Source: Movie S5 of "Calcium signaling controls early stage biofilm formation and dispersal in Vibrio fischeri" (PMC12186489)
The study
The authors adapt a static time-lapse microscopy assay to watch the marine symbiotic bacterium Vibrio fischeri on glass, and use it to ask which genetic and environmental factors affect its biofilm behaviour.

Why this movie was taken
It compares one wild-type strain, ES114 (a squid isolate), in two media, side by side. Left panel: tTBS (Tris-buffered tryptone-salt medium) with 10 mM added calcium chloride, about the level in seawater. Right panel: tTBS with no added calcium. Highly diluted bacteria were left for 1 h in borosilicate glass-bottomed wells, then washed and covered with fresh medium; imaging began 45 min later. Fields were chosen to contain a small group of bacteria or several single cells on the glass. Imaging is differential interference contrast (DIC), 40x air objective, at 25°C; there is no fluorescent marker, and grey shading is optical contrast only. One image every 5 min for 10 h. No clock or scale bar is visible in the frames supplied; panels in the matching figure are 46 µm wide.

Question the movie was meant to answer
Does added calcium make a difference to how the bacteria behave on the glass over time, and if so, how and when?

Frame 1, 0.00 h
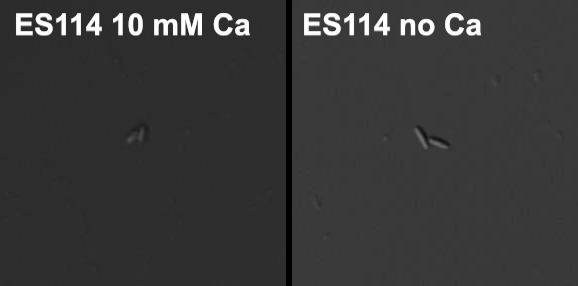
Vibrio fischeri, a rod-shaped marine bacterium that colonises the squid light organ, alternates between swimming on a tuft of polar flagella and living attached to surfaces. From other work, attachment and cohesion in this species draw on large surface adhesins and secreted polysaccharides, notably SYP and cellulose, and the second messenger cyclic di-GMP favours the attached state. Seawater-level calcium is known to raise production of both polysaccharides, partly through cyclic di-GMP signalling, and could also bridge adhesins or matrix directly. The experiment asks whether calcium changes what the offspring of a few founders do: stay on the glass and pile up, spread as a thin layer, or leave.

At present both populations are founders that survived washing, nearly two hours after they were first placed on the glass. Each medium holds one clear pair of touching rods, the calcium pair side by side at a slight angle, the no-calcium pair meeting at their ends, perhaps sisters from a recent division. The no-calcium rods look longer, roughly 4 µm against 2 to 3 µm, but two cells per condition may differ simply in cell-cycle stage or tilt. Neither pair has built a cluster, and DIC would not reveal thin matrix, so no calcium effect can be read yet.

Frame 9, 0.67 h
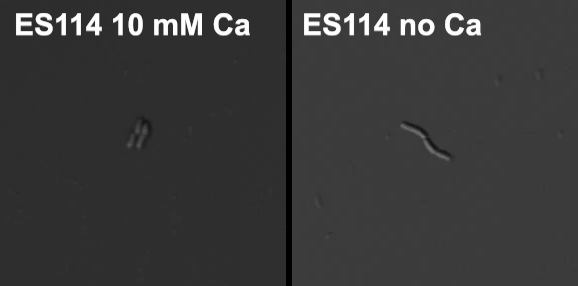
Both populations are growing, but without calcium one founder has already left. Its partner keeps its place on the glass, so the pair's contact was weak. The lost cell may have swum off or simply detached; five-minute sampling cannot tell which.

The remaining no-calcium rod pinches at mid-cell by about 0.4 h, and its two daughters stay end to end while the chain roughly doubles in length, from about 4.5 to 9 to 10 µm between 0.25 and 0.67 h. Late on, the upper daughter swings about the junction and both daughters look bent or pinched near their middles, suggesting another division is near. The swing implies the far pole is loosely held.

With calcium, both founders stay, lengthen and probably divide, now forming about four short cells in two parallel files. This tight packing would fit stronger cell-cell or cell-glass adhesion, but one departure is too little evidence to credit calcium, and neither group has yet become a biofilm.

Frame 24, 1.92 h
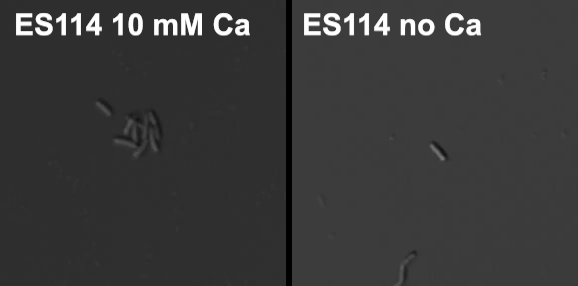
Without calcium, growth continues but the offspring do not stay. By 0.83 h the loosely held upper daughter has gone, leaving one rod of about 3.5 µm, probably half of the lower daughter. It lengthens to about 7 µm and constricts by 1.50 h, loses one half by 1.58 h, and repeats the cycle: two linked rods at 1.83 h become one at 1.92 h. Each division probably leaves one daughter holding the glass while its sister swims or drifts away. Cells appearing elsewhere could be re-landed offspring or newcomers; one is gone from its spot by 1.92 h.

With calcium, most offspring stay together, rising from about four cells to nine or so. Their files open abruptly into a ring at 1.25 h, which fills as cells divide, so they hold together yet can still pivot and slide. One rod now sits apart, perhaps a leaver or an arrival. The calcium group doubles its area about every 40 minutes, and the calcium-free rod doubles its length as fast, so retention rather than growth is the main difference. The study's companion movie of mutants lacking SYP, cellulose and the adhesin LapV, singly or together, still shows early clusters, so another form of adhesion probably does this work.

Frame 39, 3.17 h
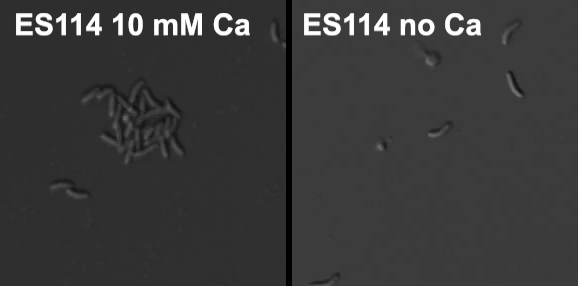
With calcium, the colony keeps nearly all its offspring. Growth alone could explain its rise from about nine rods to roughly twenty-seven: the covered area about triples in 1.25 h, over one and a half doublings, near the earlier 40-minute pace. The separate rod lengthens and divides by 2.33 h; its descendants stay linked in a bent chain that meets the main group by about 3.00 h. A newcomer settles by 2.67 h, and its two daughters also remain in contact. Adhesion therefore seems to act on recent arrivals too. Most rods still lie flat, but compact bright spots suggest that crowding is tipping some upright.

Without calcium, cells reach the glass but few stay. The central resident lengthens, folds at a joint by 2.33 h and has left with its partner by 2.58 h. A pair beside it loses one member by 2.50 h while the other holds until about 2.67 h, the same one-daughter-stays pattern. Most arrivals last 10 to 25 minutes; one chain at the field's edge stays half an hour. Two compact bodies also settle, one with a tail by 2.50 h and a smaller one by 2.83 h, either upright cells or debris. Calcium probably stabilises attachment after contact.

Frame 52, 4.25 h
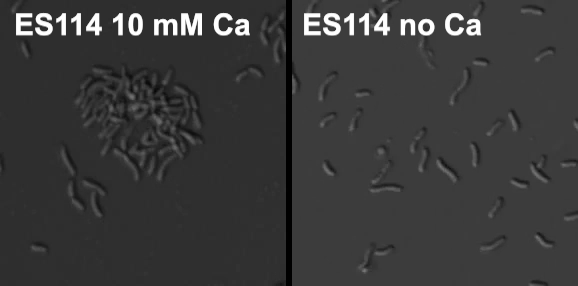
With calcium, the colony holds its offspring as it expands, from about twenty-seven rods to probably sixty or more; overlap prevents an exact count. Covered area doubles in 65 minutes, slower than the earlier 40, so division is slowing, cells are stacking or a few are leaving, while recruitment may add some. Rim rods splay outward and the group widens from about 17 to 21 µm, while overlapping, bright end-on rods persist inside, so crowding probably drives both spreading and tilting. The satellite pair becomes four by 3.50 h; its cells drift slightly apart but stay neighbours, so retention does not require tight contact.

Without calcium, surface cells rise from about five to more than thirty, too fast for growth of those residents. Most positions change within ten minutes, although a few rods hold for 10 to 15 minutes, and the count dips at 4.08 h, so a growing swimming population is probably landing more often and leaving again. The tailed round body flattens into an irregular strand by 3.33 h, probably debris or a dying cell. The smaller compact body, present since 2.83 h, has not visibly grown and may be a non-growing cell.

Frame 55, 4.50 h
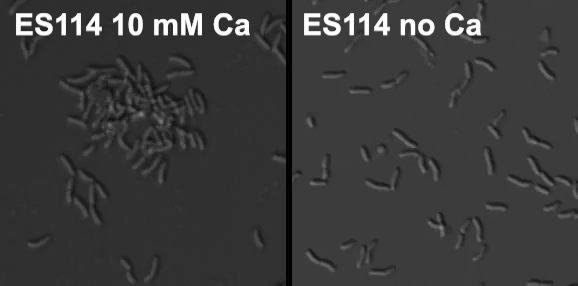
With calcium, the colony stays attached but behaves as a pliable group. A small triangle of rods inside it keeps its shape while rods around it pivot, and the bright, probably tilted or stacked cells shift from one image to the next. Rim rods swing outward by 4.42 h, widening the group from roughly 21 to 24 µm, and a few now lie separated from it. Growth pressure could push them out, or edge contacts may be loosening; this is not yet dispersal. Satellite cells lengthen and divide, from about five to seven or eight, and remain neighbours. New cells land below by 4.50 h, but a pair above leaves by 4.33 h, so calcium does not hold every cell.

Without calcium, surface cells stay in the mid-thirties, then jump to nearly fifty between 4.42 and 4.50 h, too fast for division, so mostly landings. Turnover continues, but a few pairs hold for 10 to 15 minutes. No cohesive cluster forms.

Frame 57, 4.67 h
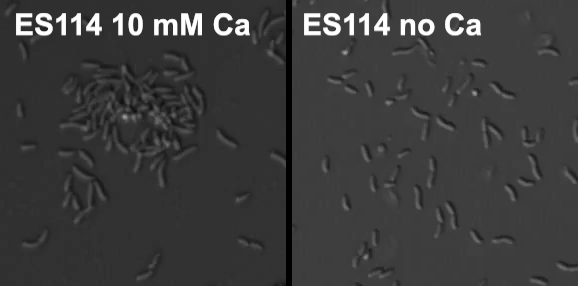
With calcium, the colony stays attached while its rods keep rearranging. The small triangle I described as keeping its shape loses its outline by 4.58 h, and a gap beside it opens wider, with bright, probably tilted cells along its upper edge. This suggests that contacts can be remade without releasing the group. The main group remains about 24 µm wide, so this is mostly internal movement. By 4.67 h several single rods and short pairs lie on previously bare glass, some well away from the rim. Their sudden appearance fits swimmers landing, although cells shed from the colony could contribute. The satellite group gains a rod close by at 4.58 h, probably a recruit.

Without calcium, landings carry the surface population from nearly fifty to almost sixty cells at 4.58 h, and departures begin to trim it by 4.67 h. Most cells change place between images. A few hold on, including the rod beside the persistent compact body. Several bright, compact ends appear by 4.67 h, perhaps rods held by one pole as they land or leave; still no colony forms.

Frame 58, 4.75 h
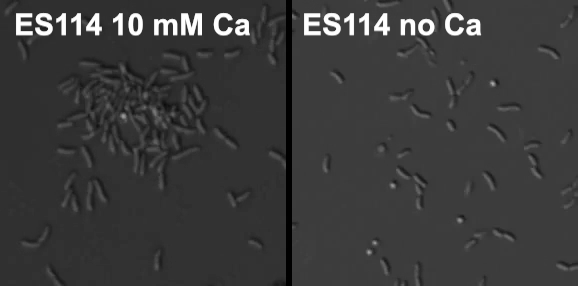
With calcium, the colony stays anchored while its interior keeps rearranging. Rods now lie across the gap that had opened inside it, and the row of bright, probably tilted cells along the gap's upper edge shrinks to one spot, so some of those cells may have tipped flat into the space. The main body stays about 24 µm wide. Retention is weaker outside it: the satellite group drops from seven or eight rods to five, and two single rods and members of two short pairs vanish while others land. Calcium alone therefore does not secure a cell; time on the glass or neighbours may matter too.

Without calcium, departures outnumber landings: surface cells fall to about forty, and the area they cover drops by a third in five minutes. Several isolated round bright spots now stand clear of any rod, probably cells held upright by one pole; how firmly they are held is not yet clear. A few residents persist, including the rod beside the compact body, but no cluster forms around them.

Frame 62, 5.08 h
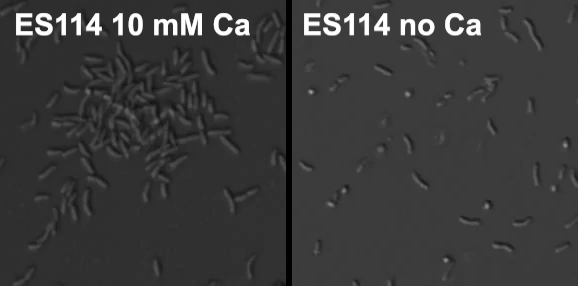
With calcium, the colony stays anchored but relaxes into a flatter, broader patch. It reaches about 30 µm across by 4.92 to 5.00 h as rim rods link to neighbours, then bright, overlapping cells in the interior give way to separate flat rods at 5.08 h. Covered area grows only about a fifth in these twenty minutes, so sliding, linking and tipping over probably contribute more than growth. Outlying groups also join up: a rod bridges to the pair beside the colony by 4.92 h, and the bent pair below the satellite swings into a chain reaching toward it. Such joining would reflect growth and recruitment together.

Without calcium, the surface keeps emptying to about thirty rods by 4.92 h, less than half the area covered at the peak twenty minutes earlier, and then levels off. This wave of landing and leaving happens without any colony to disperse. Several rods gather around the compact body at 4.92 h but scatter by 5.08 h, so encounters do not become cohesion. Three bright spots stay put for 10 to 15 minutes, so upright attachment by one pole can last.

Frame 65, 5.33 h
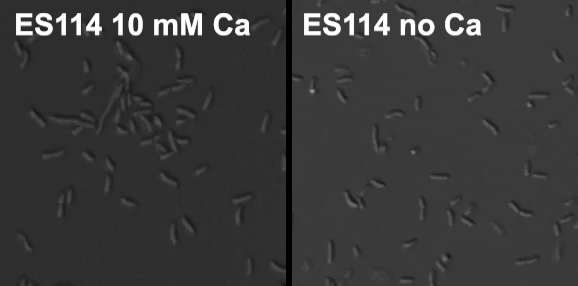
With calcium, the colony abruptly disperses. It is still intact at 5.25 h, though its rim is looser and single rods surround it. Five minutes later, probably well over a hundred surface cells have fallen to about half or fewer and covered area by nearly 60%, leaving a sparse core of some two dozen rods around a strand about 9 µm long, wider and fainter than a rod, perhaps a lifted chain or trailing matrix. The satellite and the group at the upper edge thin out in the same step, although neither is fused with the core, so a cue shared through the medium, such as falling oxygen or nutrients, is likelier than local crowding. Several outlying rods keep their places, arguing against bulk washing. In V. fischeri, low cyclic di-GMP lets the LapG protease cut the adhesin LapV (PMC12369385), which would suit such speed. In the study's companion movies, however, strains lacking LapG, or all three autoinducers, still disperse at about this time, so neither is essential. The widening I attributed to sliding and tipping may have been early loosening.

Without calcium, about fifty cells keep turning over with no matching drop, so this exodus belongs to the calcium-dependent cluster.

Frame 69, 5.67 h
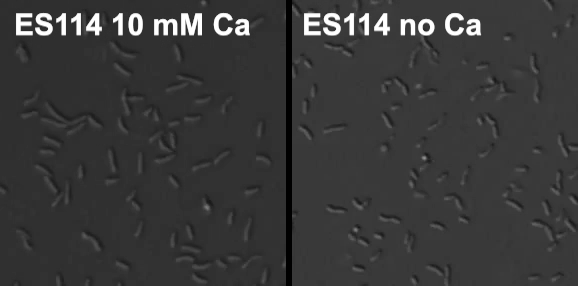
With calcium, the colony finishes coming apart, but the glass does not empty. The remaining core sheds its members in steps: the long faint strand is still there at 5.50 h and gone by 5.58 h, and by 5.67 h only a small fan of rods and a bent chain beside it stay grouped. Meanwhile bare glass gains many rods at 5.42 h, about half as much covered area again, too quickly for division, so swimmers, perhaps including released colony members, are landing. About a quarter of that area is lost by 5.50 h, while other rods keep their places for 10 to 15 minutes. Dispersal therefore removes cell-cell cohesion while leaving some individual contact with glass, possibly through loss of a matrix or adhesin that DIC cannot show.

Without calcium, surface cells rise from about fifty to roughly eighty, with a peak near 5.50 h, mostly by landing, and turn over faster. Several rods collect around the compact body by 5.50 h, yet none remains beside it at 5.67 h. Numbers on the glass are now of the same order in both media, but residence times still differ.

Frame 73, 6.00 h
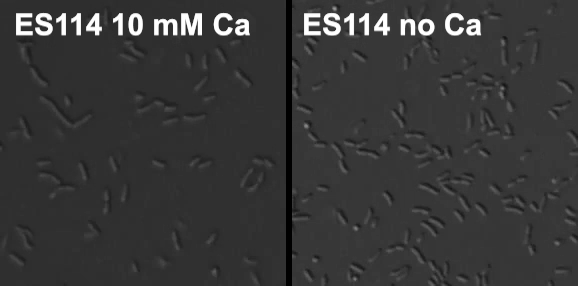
With calcium, the dispersed population goes on losing its hold on the glass, falling from roughly sixty-five rods to about forty-five by 5.92 h before a few landings by 6.00 h. The last fan of the core breaks up between 5.75 and 5.92 h, while the bent chain sheds members but persists as a V. Released cells should add swimmers, so a thinning surface layer probably means that they attach less readily, or gather elsewhere, perhaps nearer oxygen.

Without calcium, the surface population rises from about eighty to nearly 120. That is half as many again in twenty minutes, and new rods appear on bare glass between images, so landing dominates. Retention is improving too: several neighbouring rods below the centre keep their places from 5.83 to 6.00 h, and others join small groups. Denser settlement may explain these groups, since exchange continues around them and no cohesive colony has formed. The no-calcium surface is now the more populated.

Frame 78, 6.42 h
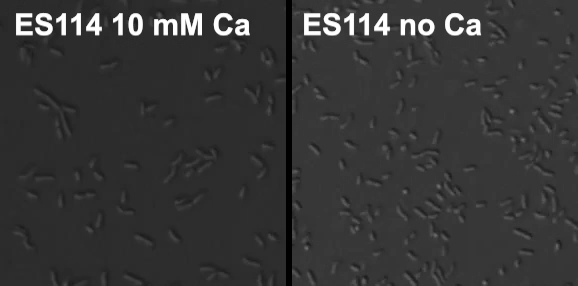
Without calcium, the population is holding the glass better. Exchange stays brisk until about 6.17 h, but from 6.25 h several single rods and small groups keep their places through 6.42 h, and a V-shaped group in the upper part of the field lasts from about 6.08 h. Numbers rise modestly, to about 130 to 140, while the area they cover falls slightly, because the rods are shorter: about 2.1 µm at the median, against 2.8 µm near 5.6 h. This fits cells dividing faster than they elongate as growth slows in a crowded medium, although tilt could contribute. Many of the lasting rods have no close neighbours, so crowding alone no longer explains retention, and there is still no cohesive colony.

With calcium, the surface loss has stopped, with roughly fifty to sixty rods present, and these rods have shortened just as much. The V-shaped chain folds into a side-by-side bundle at 6.17 h, then crosses over itself and persists. A second group gathers right of centre by 6.33 h, while the chain on the left breaks up. Cells can therefore still cling together locally, but the colony has not reformed.

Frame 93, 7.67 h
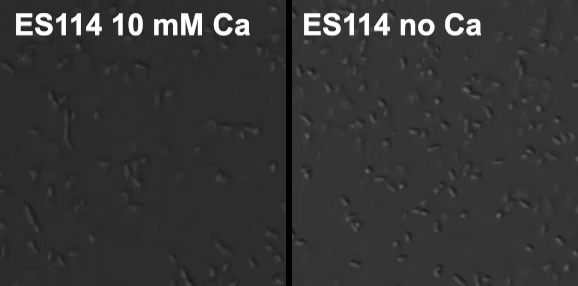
Both populations now look like nutrient-limited cells exchanging between fluid and glass, with neither rebuilding a colony. Rods shorten further, to about 1.75 µm at the median with calcium and 2.0 µm without, supporting the idea that division is outpacing elongation as growth slows, though tilt still complicates length.

Without calcium, the surface population holds near 140 to 150 until about 7.17 h, then drops by about a quarter within five minutes and levels off near 110. The V-shaped group is gone by 6.83 h and a long bent chain by 7.50 h, yet some sixty cells hold their places from 7.33 to 7.67 h. The better retention I described thus lasts for individuals but not for groups.

With calcium, a brief wave of landings carries the surface to about ninety rods at 6.50 to 6.58 h. Most of the gain is lost by 6.83 h, and roughly fifty to sixty cells remain from 7.17 h. The second group disperses, while the crossed chain dwindles to a single file about 6 µm long. A few contacts thus outlast the general loss of cohesion, unless the file has stopped growing altogether. Faint, blurred cells in both media, from about 6.9 h without calcium, probably lie just above the glass, a suspended pool feeding this exchange.

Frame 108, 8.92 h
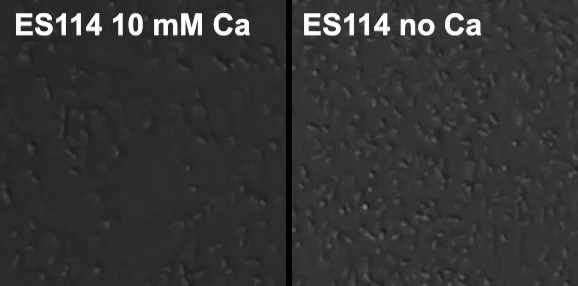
Without calcium, swimmers are settling on the glass in new waves, so the levelling-off I described was only a pause. The surface population roughly doubles, from about 110 to 200 or a little more, in two bursts, at 7.83 to 8.25 h and 8.58 to 8.83 h, with a dip between, too quickly for division. Some cells stay: an end-to-end pair near the centre holds from 7.67 h to at least 8.67 h with little lengthening, supporting slowed growth, and about thirty short or compact cells keep their places from 8.33 h. A thin filament or unseparated chain of about 20 µm lies across the field at 8.42 to 8.50 h and is gone by 8.58 h. Most other positions change, so this is a crowded exchanging layer with scattered residents rather than a colony.

With calcium, no comparable settlement follows and no colony returns. The single file persists, slightly shorter, in focus among increasingly blurred cells, suggesting that many of these hover above the glass. Long rods or chains appear elsewhere only briefly. The dispersed population probably remains less ready to attach, though why is not visible.

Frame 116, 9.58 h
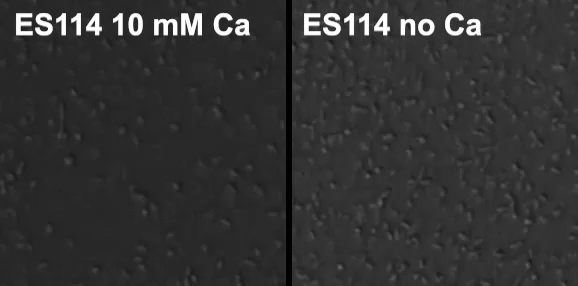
Both populations have settled into exchange between fluid and glass, and neither rebuilds a colony. Without calcium, the settlement wave levels off: the surface holds roughly 200 cells, fluctuating but with no sustained rise, so landings and departures probably now balance. Most attachment remains brief. A compact ring of cells and a neighbouring pair present at 8.92 h are gone five minutes later, a curved filament or chain appears only at 9.17 h, and a shorter chain lasts from 9.17 to 9.25 h before leaving. Yet about twenty-five compact cells, roughly one in eight, hold their places through this churn.

With calcium, the surface stays sparse, mostly short rods and blurred cells that change place. The single file holds its position throughout, at about 5 µm, with a compact cell at or near its lower end from 9.25 h, and about a dozen short or compact cells elsewhere also stay put. The file neither lengthens nor gathers a cluster, so it may be a non-growing or dead remnant, weak evidence for lasting cohesion. Long residence by scattered single cells therefore occurs in both media and is not calcium's mark. Calcium's clear effect was temporary: early retention and clustering, then dispersal without recovery so far.

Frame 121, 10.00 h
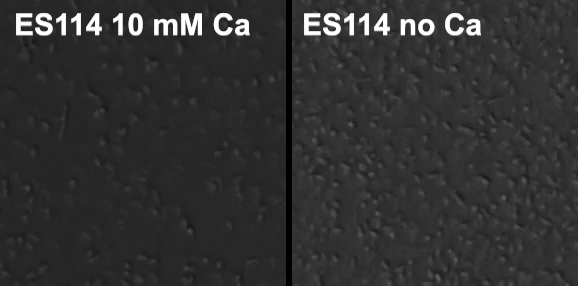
Neither population rebuilds a colony by the end. Without calcium, the surface layer thins slightly around 9.67 to 9.75 h and refills by 10.00 h to somewhat over 200 cells. Most positions change between images, with fewer than twenty cells holding their places, so landings and departures still set its density rather than growth.

With calcium, the glass stays sparse, with many blurred cells probably just above it. The compact cell beside the single file leaves by 9.83 h, so it was only a visitor. The file then leans over by 10.00 h without clearly lengthening; it is held but not rigidly fixed, and whether it is alive remains open.

In these two fields, calcium favoured retention and clustering for about five hours, followed by abrupt dispersal and weaker resettlement, while cells without calcium never built a cohesive colony. A reversible switch through cyclic di-GMP would fit: calcium raises it through the sensor CasA, which also restrains motility (PMC8576532), and in the study's companion movie cells lacking CasA hardly cluster even with calcium. DIC cannot identify the adhesive molecule or the trigger for dispersal.

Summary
*Vibrio fischeri* cells alternate between swimming and surface life, so the population on the glass depends on growth, cohesion, landing and departure. With calcium, the two founders' offspring mostly stayed: about nine rods at 1.92 h, some twenty-seven by 3.17 h and probably over sixty by 4.25 h. Growth could explain much of this: covered area doubled about every 40 minutes at first, as fast as a calcium-free rod lengthened, then more slowly. The colony was pliable: rods pivoted, tilted and remade contacts. It flattened around 5.08 h, largely dispersed between 5.25 and 5.33 h, and its remnants mostly came apart by about 6 h. Rods landed again, notably at 5.42 and 6.58 h, but no colony re-formed and the glass stayed sparse.

Without calcium, cells also divided, but offspring left early and the original residents were gone by 2.58 h. From about 4 h landings outpaced growth; the surface filled, more than half emptied between 4.58 and 4.92 h, and then refilled in waves to a dense, exchanging layer of somewhat over 200 cells by 10.00 h. Calcium is known to raise cyclic di-GMP through the sensor CasA and to restrain motility (PMC8576532). In the study's companion movies CasA is needed for clustering, but SYP, cellulose and LapV are not, so the early adhesive remains unidentified.

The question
Yes: calcium made a clear but temporary difference. It favoured retention and cohesive clustering for about five hours, followed by abrupt dispersal and, in this field, weaker resettlement. Cells without calcium never built a cohesive colony, though they eventually covered more glass. The 4.25 h frame best shows the contrast, 5.08 h the loosened colony just before dispersal, 6.42 h its loss and 10.00 h the reversed surface densities; the dispersal itself falls at 5.25 to 5.33 h.

This movie follows one selected field per condition, but companion wild-type movies show the same clustering and dispersal, at about 5.0 to 5.6 h, and adding a calcium chelator breaks up a young colony. The movie identifies neither calcium's target nor the dispersal trigger.

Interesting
1. Separate calcium groups thinned in the same five-minute step as the main colony. This suggests a shared cue, such as oxygen or nutrients, with moderate confidence. Companion strains lacking the three autoinducers, or the LapG protease, still disperse, so neither is essential. Exchanging young and spent media, controlling oxygen and imaging a cyclic di-GMP reporter would test the cue.

2. After dispersal, calcium-grown cells stayed sparse on the glass. They may attach less readily, gather elsewhere or simply be fewer. This may be partly local: several companion calcium fields refill more densely by 10 h. Counting cells through the well's depth, then moving equal numbers to fresh glass with and without calcium, would separate these possibilities.

3. Rods shortened alike in both media, from about 4 µm at 4 h to 3 µm near 5.2 h, 2.1 µm at 6.4 h and 1.7 to 2 µm by 7.67 h, though tilt and blur complicate length. Shortening therefore began before dispersal and does not depend on calcium. Division outpacing elongation as nutrients fall is plausible, with moderate confidence, and would fit nutrient loss as the dispersal cue. Membrane staining, single-cell tracking and fresh-medium replacement would test it.

